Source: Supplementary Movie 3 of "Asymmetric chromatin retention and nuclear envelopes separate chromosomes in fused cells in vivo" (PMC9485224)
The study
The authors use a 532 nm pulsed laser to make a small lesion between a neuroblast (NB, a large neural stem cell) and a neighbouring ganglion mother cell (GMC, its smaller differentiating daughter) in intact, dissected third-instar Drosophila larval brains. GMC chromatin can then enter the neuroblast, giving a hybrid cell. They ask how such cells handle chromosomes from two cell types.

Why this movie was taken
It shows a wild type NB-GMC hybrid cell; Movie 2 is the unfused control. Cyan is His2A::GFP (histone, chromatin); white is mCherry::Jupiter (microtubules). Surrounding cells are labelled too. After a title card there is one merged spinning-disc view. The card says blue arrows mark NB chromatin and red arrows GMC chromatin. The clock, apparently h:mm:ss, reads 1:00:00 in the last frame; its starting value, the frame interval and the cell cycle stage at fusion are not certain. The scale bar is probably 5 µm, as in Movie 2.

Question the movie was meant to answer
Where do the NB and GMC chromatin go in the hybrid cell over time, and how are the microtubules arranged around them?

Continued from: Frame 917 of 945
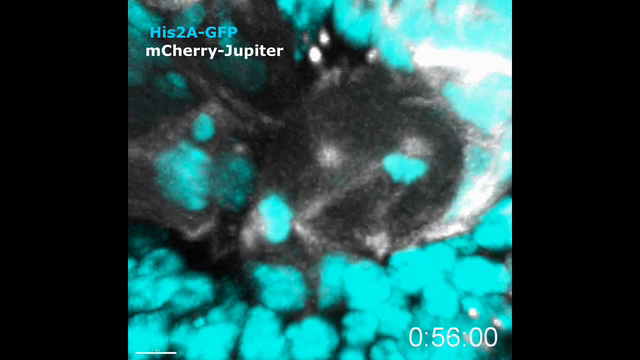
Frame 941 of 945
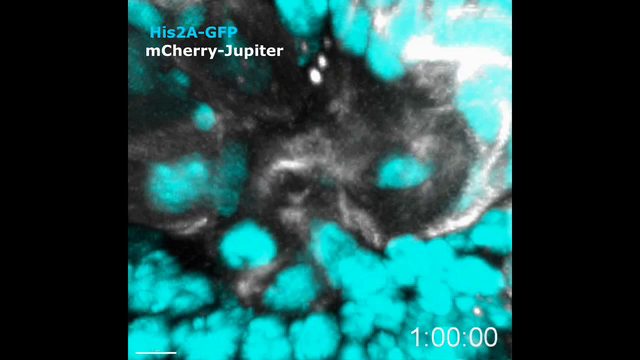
The hybrid cell is exiting mitosis: daughter nuclei re-form while its spindle collapses into curved interphase-like bundles. Nuclear separation rises from about 17 to 21 µm (if the bar is 5 µm), mainly because the basal nucleus moves outward, rounding with its aster on the far side. The apical nucleus stays near its aster and gains a soft edge, fitting two normally inherited poles.

The third pole never pairs with a new nucleus. From 57:30 its fibres spread and blend with the central spindle; by 1:00:00 its focus is lost within a bright arched band. Falling Cdk1 activity probably drives this remodelling.

The lower-cortex focus stretches into an oblique band along the large daughter as a neighbouring nucleus pushes in. This may be a furrow or the neighbour's own microtubules. If a furrow, it lies farther apically than I proposed, so which daughter inherits the extra pole is unclear, as is whether cytokinesis finished. The faint chromatin fragment remains beside the arched band, outside both nuclei, so at least some probable GMC chromatin never mixed.

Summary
A neuroblast divides asymmetrically on a polarised spindle. Here it does so with GMC chromatin in its cytoplasm. At 0:00 the neuroblast is in prophase with two unequal asters; its nuclear barrier opens between 5:00 and 6:00, and a bipolar spindle captures its chromosomes by 8:00. A separate Jupiter focus, probably a GMC centrosome, is distinct from about 6:00. Dim GMC chromatin is recognisable from about 13:30-14:30, at the end of a fibre band from the basal pole. The focus reaches the neuroblast chromosomes at about 17:00 and the band joins it, forming a flanking array by 21:30, while the neuroblast chromosomes splay.

They align by about 32:00, as the extra pole slides basally along the flank, but the cell stays in metaphase. The pole then moves back, the spindle tilts with both chromatin sets, and a third pole is obvious by 47:30. Anaphase begins at about 52:30, some 46 minutes after envelope opening; the unfused control takes about seven. The neuroblast set divides between the apical and basal poles, then the spindle elongates. By 1:00:00 two nuclei of similar profile are re-forming, the third pole has dispersed and a faint chromatin fragment lies outside both nuclei. Completion of cytokinesis is not shown.

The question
The movie answers partly. Through metaphase the two sets stay distinguishable: neuroblast chromatin occupies the main spindle, while GMC chromatin lies at its flank. Between about 17:00 and 20:00 (frames 685-701) it lies on both sides of the second array, a small spot outside and a larger lump toward the neuroblast spindle. The lump later touches one end of the neuroblast plate and turns with it, but stays distinct. Frame 883 shows the third pole sharing the basal side of the spindle, so the arrays are adjacent and linked rather than one merged spindle or two independent ones.

Frames 901-917 suggest that the sets separate at about the same time. The outcome is less clear: frames 497 and 941 leave one probable GMC fragment outside both nuclei, and the remaining GMC chromatin can no longer be followed.

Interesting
1. Mitosis is greatly prolonged: 46 minutes, against about seven in the control and six to seven from envelope breakdown to mitotic exit in other work (PMC4660220). The shared checkpoint may be sensing poorly attached kinetochores, although laser damage could contribute. The delay is clear, its cause uncertain. Mad2 or BubR1 reporters, *mad2* mutants and lesions without fusion would separate these.

2. Neuroblast chromosomes divide between two poles despite a third, which slides to and fro along the spindle flank before anaphase. Existing bioriented attachments, or spatial separation, may protect them. I am fairly confident of the third pole, less so of its GMC origin. Labelling or photoconverting GMC centrosomes before fusion, then ablating the extra pole, would test its origin and whether it delays anaphase.

3. A chromatin fragment remains outside the new nuclei. It could form a micronucleus, rejoin a nucleus or be lost. Its exclusion by 1:00:00 is fairly clear within the imaged plane; its GMC origin is only probable. Photoconvertible histone confined to the GMC, with markers for centromeres (Cid), DNA damage and lamin, followed into the next cycle in full volumes, would show its origin and fate.

